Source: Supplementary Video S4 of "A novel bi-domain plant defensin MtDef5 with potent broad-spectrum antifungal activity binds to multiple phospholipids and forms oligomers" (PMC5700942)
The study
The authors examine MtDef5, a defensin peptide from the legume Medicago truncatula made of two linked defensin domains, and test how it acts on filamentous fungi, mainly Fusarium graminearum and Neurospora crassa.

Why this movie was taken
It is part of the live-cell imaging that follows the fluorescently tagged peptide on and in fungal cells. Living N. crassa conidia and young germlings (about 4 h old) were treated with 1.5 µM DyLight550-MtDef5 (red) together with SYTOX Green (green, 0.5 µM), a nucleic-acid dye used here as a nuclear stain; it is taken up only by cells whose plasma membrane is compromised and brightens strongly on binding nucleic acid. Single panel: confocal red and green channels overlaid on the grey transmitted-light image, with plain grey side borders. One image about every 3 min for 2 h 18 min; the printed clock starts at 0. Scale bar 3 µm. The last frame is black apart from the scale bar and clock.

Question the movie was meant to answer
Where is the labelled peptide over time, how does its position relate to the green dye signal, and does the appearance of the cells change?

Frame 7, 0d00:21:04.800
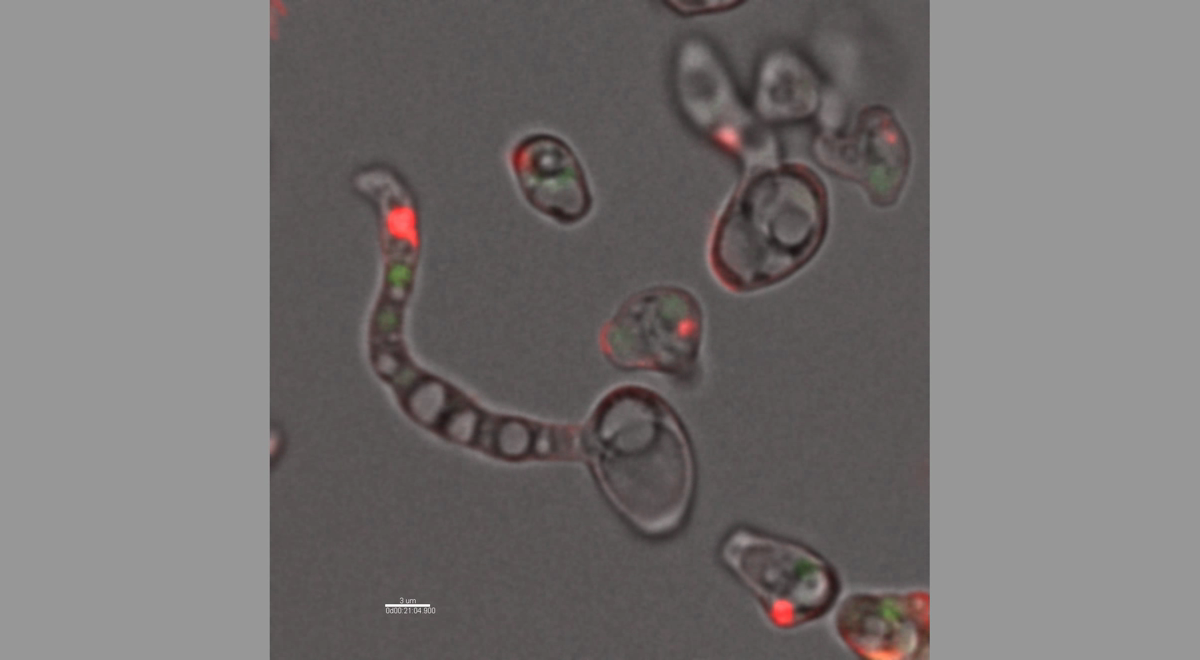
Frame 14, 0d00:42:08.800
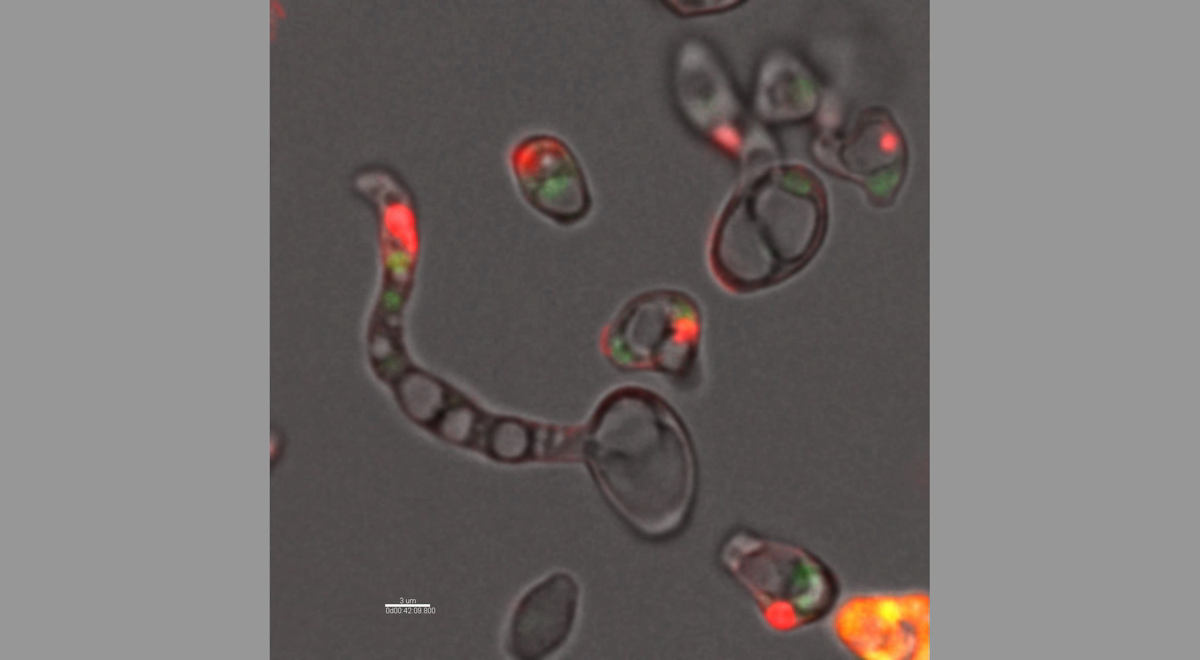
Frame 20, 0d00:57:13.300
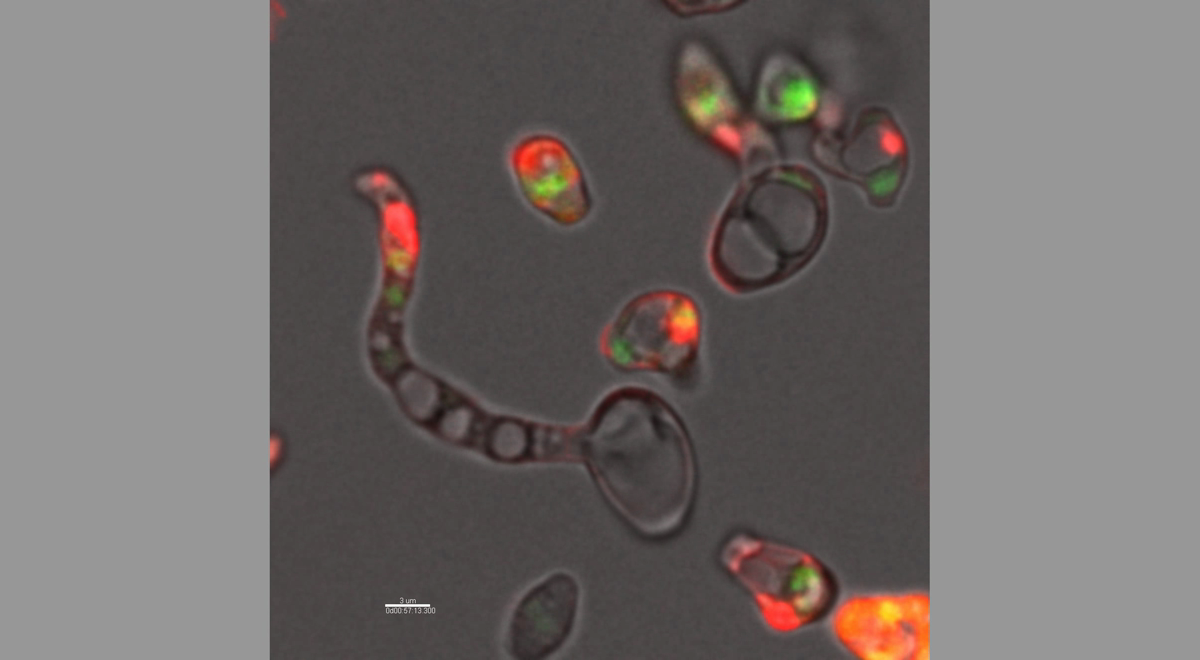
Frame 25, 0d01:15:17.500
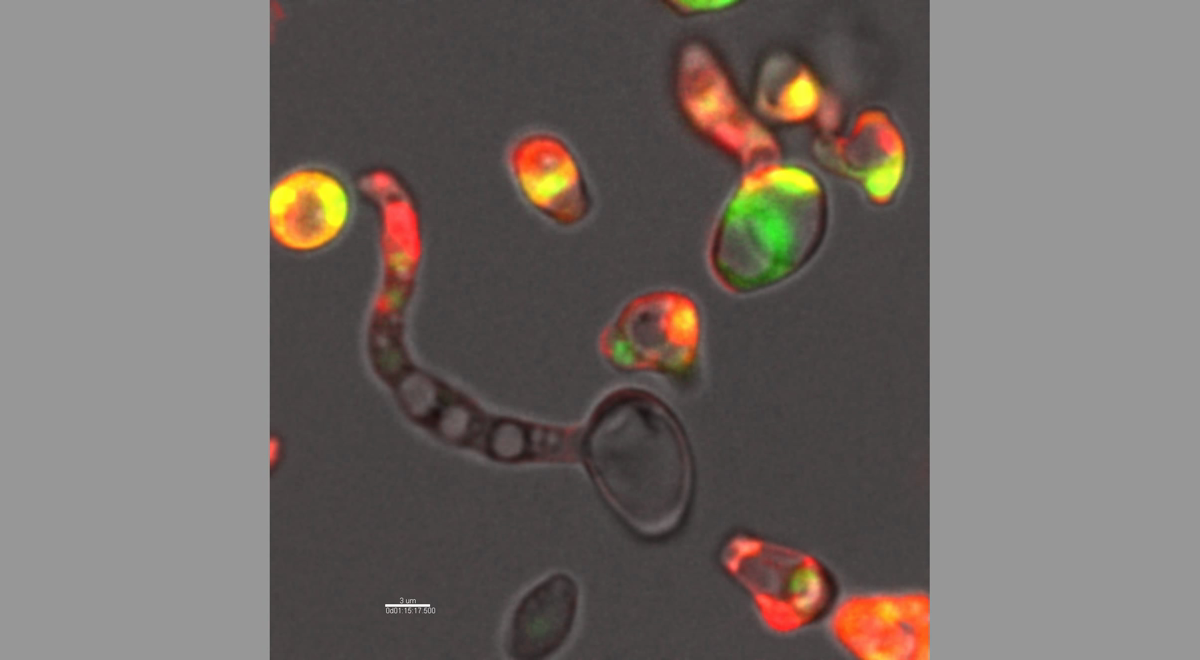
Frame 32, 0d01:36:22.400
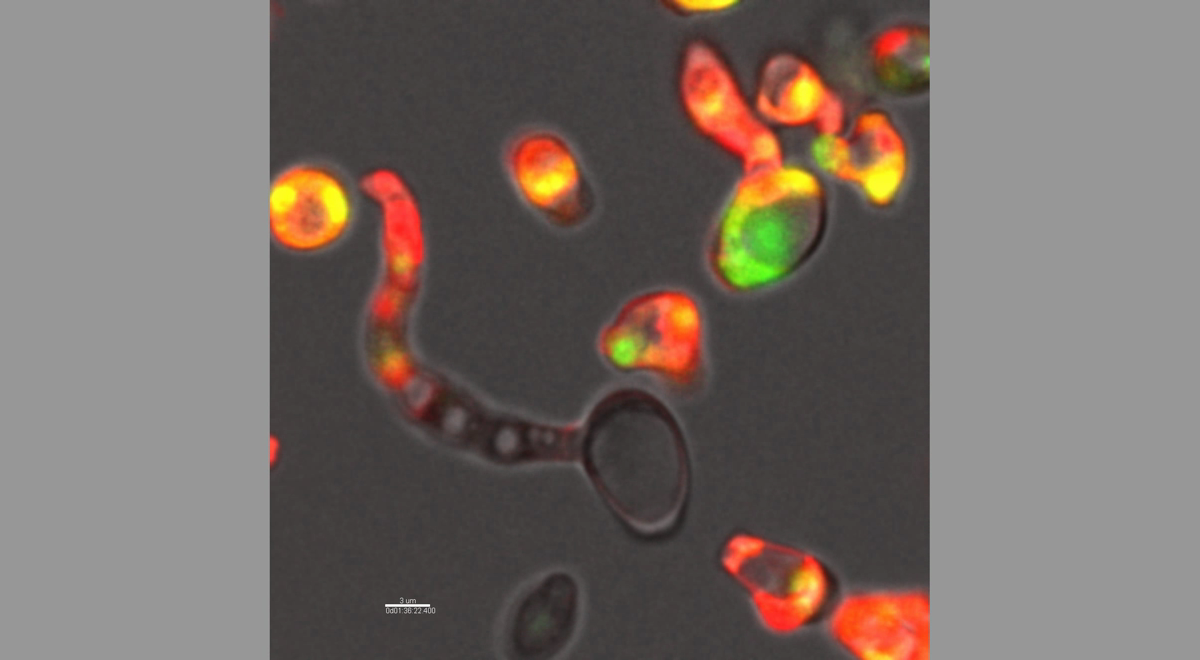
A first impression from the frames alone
Membrane failure passes through a cluster of adjacent cells in quick succession. Seen: germling and neighbour brighten with SYTOX by frame 20, the large conidium floods from the end facing them by frame 21, and the vacuolated cell brightens by frame 24. The isolated drifted conidium does not fail. Known: Neurospora germlings and conidia can fuse, and attached cells can share cytoplasm. Inference: shared cytoplasm, or material released from a lysed neighbour, may make failure contagious. Similar exposure time could also explain the clustering, since isolated cells fail at other times.

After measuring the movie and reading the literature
No sign of contagious death in touching spores
A small cluster of fungal cells does light up within about 12 minutes, but two of the four "cells" look like the spore and sprout of one germling, the last cell fills from its far side, and separate cells fail just as close together, so death passing between neighbours is not shown.

The tests that would settle contagion (fusion mutants, killing one cell by laser, many touching and separate pairs) cannot be run here. There is one cluster in one movie, and what can be measured does not favour contagion.

Neurospora spores and germlings were given a red-labelled defensin and SYTOX Green, which lights up cells that have lost membrane integrity. The brightening the first reader saw is real. The elongated part and the rounded neighbour jump between 54 and 57 min, the neck end of the large conidium by 63 min and the edge cell by 69 min. The file repeats frames, leaving 26 time points 3 or 6 min apart.

The chain of four cells does not hold up. The elongated part and the large conidium look like germ tube and mother spore of one germling, leaving three units. The edge cell then fills in the wrong direction: far lobe at 69 min, bridge at 78 min, and the bulb side facing the rounded neighbour at 90 min, with red in the same order. Separate cells fail in the same window: an isolated conidium at about 54 min and a top-edge cell from 69 min. At lower right, two closely apposed cells are far out of step, one at 27 min and the other at half-maximum at 90 min.

The other movies agree. In S2, three separate germlings flood at about 53, 60 and 70 min, so a 12-min spacing needs no contact. In S1, a debris-linked Fusarium pair is discordant. S3 was only viewed.

The likelier account is that each cell fails on its own and label spreads within it. A compact red focus precedes the main green step in 8 of 10 units. Two do not fit, and one, the rounded cell, is in this cluster. The large conidium also fills from the end opposite its red rim, and green in the edge cell rises first away from its red spot. So early peptide foci are seen, but failure at those foci is not shown. Three units in 12 min is mildly tight (5-12% of random triples, chosen after the fact), and the rounded cell's stalk reddens before the edge cell fails.

The source paper reports entry sites followed by spread inside N. crassa germlings (Fig. 4B) and shows this field as one late still (Fig. S3). Death linked to fusion is known in Neurospora, but no bridge is visible here. I leave about 5% for an unseen junction or a released factor.

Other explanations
(a) Failure passed by fusion or shared cytoplasm between separate cells (about 5%). For: the stalk of the rounded cell ends beside the edge cell's bulb, and reddens before the edge cell fails. Against: the bulb side facing it fills last; no open bridge is visible.
(b) Lysate or peptide from a dead neighbour (about 5%). For: adjacency and a lag of 6-12 min; diffusion would not need the bulb to fill first. Against: corner/lower pair lags by 40-60 min; S1 pair discordant; dead cells keep gaining red signal.
(c) Shared exposure or developmental state, which would set a common window without contact. Fits the 50-75 min cluster of failures here and in S2; compatible with the main account and not separable from it. It does not by itself explain cells failing at 27 min or never.
(d) Imaging artefact (under 3%): repeated frames coarsen timing, and parts of the cluster are out of focus, so onset in the elongated and rounded cells is less certain; but steps of about 60 to 190 levels in chosen cells, while the background falls smoothly, are not explained by this.

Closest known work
PMC5700942 (source; opened at passages and figures): same entry-site uptake and spread within a germling; it does not order neighbouring cells. Nothing supported is left as new beyond the failure times of this cluster. PMC6455062 (review, opened at passages): fusion of incompatible N. crassa cells triggers death, and some fusion mutants lyse; known link between fusion and death, but without peptide. PMC6078979 (opened at passages): azole-treated A. fumigatus compartments lose integrity and septa seal off damage; different drug and fungus. PMC3853197 (MtDef4 permeabilises and enters F. graminearum; abstract only). PMC6298785 (E. coli that absorb LL37 help others survive; abstract only): opposite neighbour effect. Searches for peptide-induced death spreading between fungal cells gave no direct match.

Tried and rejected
Random-triple test of failure times: 5-12%, post hoc, too few units to carry weight. Looked for a front passing from rounded cell through stalk and bulb into the edge cell: found the reverse order inside the edge cell. Looked for concordance in other close pairs: 0 of 2. Claim that every cell has its own focus before failure: dropped, it holds for 8 of 10. Positive control: the same measures recover fronts that can be seen, in the large conidium and in the left germling of S2.

